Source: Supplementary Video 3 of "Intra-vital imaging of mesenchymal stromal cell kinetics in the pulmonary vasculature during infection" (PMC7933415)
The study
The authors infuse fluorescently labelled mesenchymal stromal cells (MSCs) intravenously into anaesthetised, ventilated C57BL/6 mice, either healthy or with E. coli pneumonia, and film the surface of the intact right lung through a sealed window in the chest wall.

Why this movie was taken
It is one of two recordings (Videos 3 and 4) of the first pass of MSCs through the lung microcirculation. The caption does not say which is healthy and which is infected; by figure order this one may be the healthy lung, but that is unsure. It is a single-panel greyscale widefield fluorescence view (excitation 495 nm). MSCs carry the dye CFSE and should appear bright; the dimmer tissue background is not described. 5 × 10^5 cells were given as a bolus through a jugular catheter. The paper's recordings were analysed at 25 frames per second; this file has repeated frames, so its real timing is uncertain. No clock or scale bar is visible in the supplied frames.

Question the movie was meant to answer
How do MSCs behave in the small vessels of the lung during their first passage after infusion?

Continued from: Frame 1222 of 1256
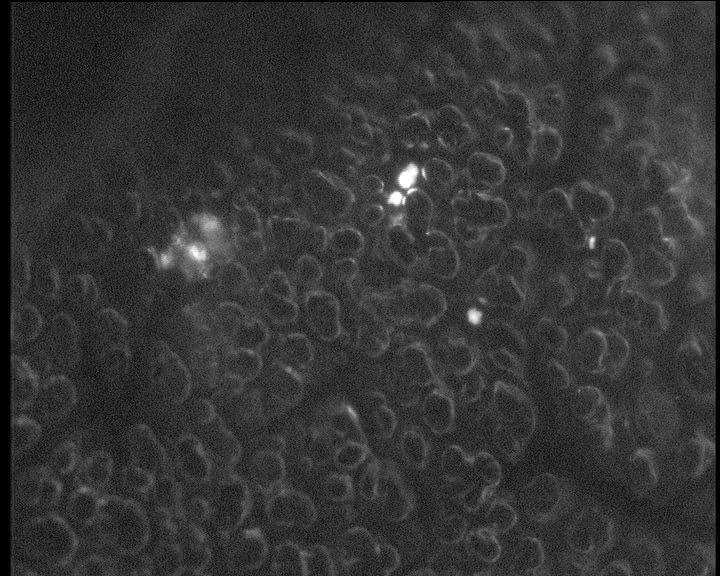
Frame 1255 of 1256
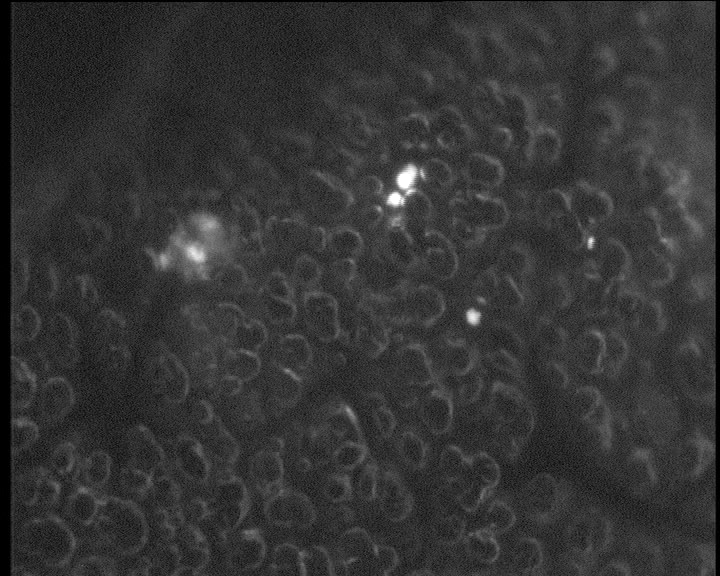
The lung completes two more out-and-back excursions, and its MSCs end the recording where they were lodged. The tissue smears at frames 1227 and 1244, moves off in much the same oblique direction each time, and settles back to nearly one resting position by 1239 and again by 1255. This repetition, at the same interval as the strokes from the start of the movie, points to the ventilator and not to operator movement here. The close pair, single cell, narrow body and cluster return beside the same open alveoli, without visible slip or release.

At 1244 the narrow body almost disappears while the single cell remains a dim disc, and when both are sharp it gives only about 55–60% of that cell's light: a fragment, a partly hidden cell or a weakly labelled MSC.

Overall, the movie shows MSCs delivered quickly, one caught in motion over about five cell widths, then stopping abruptly and staying put. They are most likely wedged in vessels narrower than themselves, though adhesion is not excluded. At least two labelled bodies appeared in dark channels and were gone within a few frames, so some probably passed on, but the movie cannot give the fraction, and open alveoli alone do not establish that this lung is healthy.

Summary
In the lung, blood crosses a dense capillary mesh in the alveolar walls, the first capillary bed that MSCs infused into the jugular vein meet. Suspended MSCs are typically wider than these capillaries; about 20 µm was measured in mouse blood (PMC4770280). Throughout, open alveoli move in and out of focus every 14.4 frames, as a ventilator would drive them (about 104 strokes per minute if 25 frames per second holds). No MSC is identifiable through frame 262. A dim CFSE spot lodges by 268 and a brighter MSC by 313. A third is caught arriving: it enters beside a dark channel at 346, crosses about five cell widths by 352, settles slightly and stays. A diffuse glow from probable deeper cells builds up from about 487. Brief bodies in dark channels at 373–376 and 1009–1012 are soon gone. From about 664 the field travels across the main lobe and brings in more lodged MSCs, whose arrival times are unknown; at 1060–1114 it returns to the third MSC, still in place. From 1123 to 1255, a close pair, a single cell, a narrow body and a cluster keep their spacing. No lodged cell is seen to roll or release. Most likely the cells are wedged in vessels narrower than themselves, although adhesion could contribute. Nearby alveoli remain open.

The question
The movie answers the question in part. MSCs arrive fast and many stop abruptly: the one caught in motion was carried in within about six frames, halted, and held its site to at least frame 1114, about 30 seconds at 25 frames per second. Six cells followed from 763 to 889 kept their spacing to about an eighth of a cell width. Not all labelled bodies stop, since two seen in dark channels vanished within a few frames. The fraction retained remains unknown, because passing cells are dim, brief and easily lost during defocus. Shape change during squeezing is not resolved. True dwell times depend on the uncertain frame rate, and wedging cannot be separated from adhesion. Video 4 of the study shows the same alveoli and some of the same lodged cells with more cells added, so it is probably a later recording of this lung and not a healthy-versus-infected partner. Neither can show here whether infection matters.

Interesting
The caught MSC enters beside the dark channel and stops well away from it, which suggests that the channel feeds that site. Confidence is moderate, since a deeper crossing vessel could look the same. Labelled plasma filmed with the cells would show the route, the flow direction and whether flow continues past the plug.

Several MSCs share a site: a close pair, a cluster with about three bright cores (1189–1255), and a glow that grows beside an MSC already lodged (487 to about 630). One cell may block a vessel and catch followers, or cells may arrive clumped. Grouping is fairly certain, its cause is not. Two-colour MSCs infused separately or premixed would test this.

A narrow body stays slender when sharp and gives only about half the single cell's light. It could be a fragment, a partly hidden cell or a weakly labelled MSC. A nuclear dye, a membrane label and confocal stacks would distinguish these.

Lodged MSCs stay put through dozens of ventilator strokes, so cyclic stretch does not visibly free them. In Video 4, three cells keep their sites but a pair and its neighbour lie one to two cell widths away, so slow shifting or replacement may follow. Varying tidal volume, blocking integrins and infusing size-matched inert beads would separate wedging from adhesion.

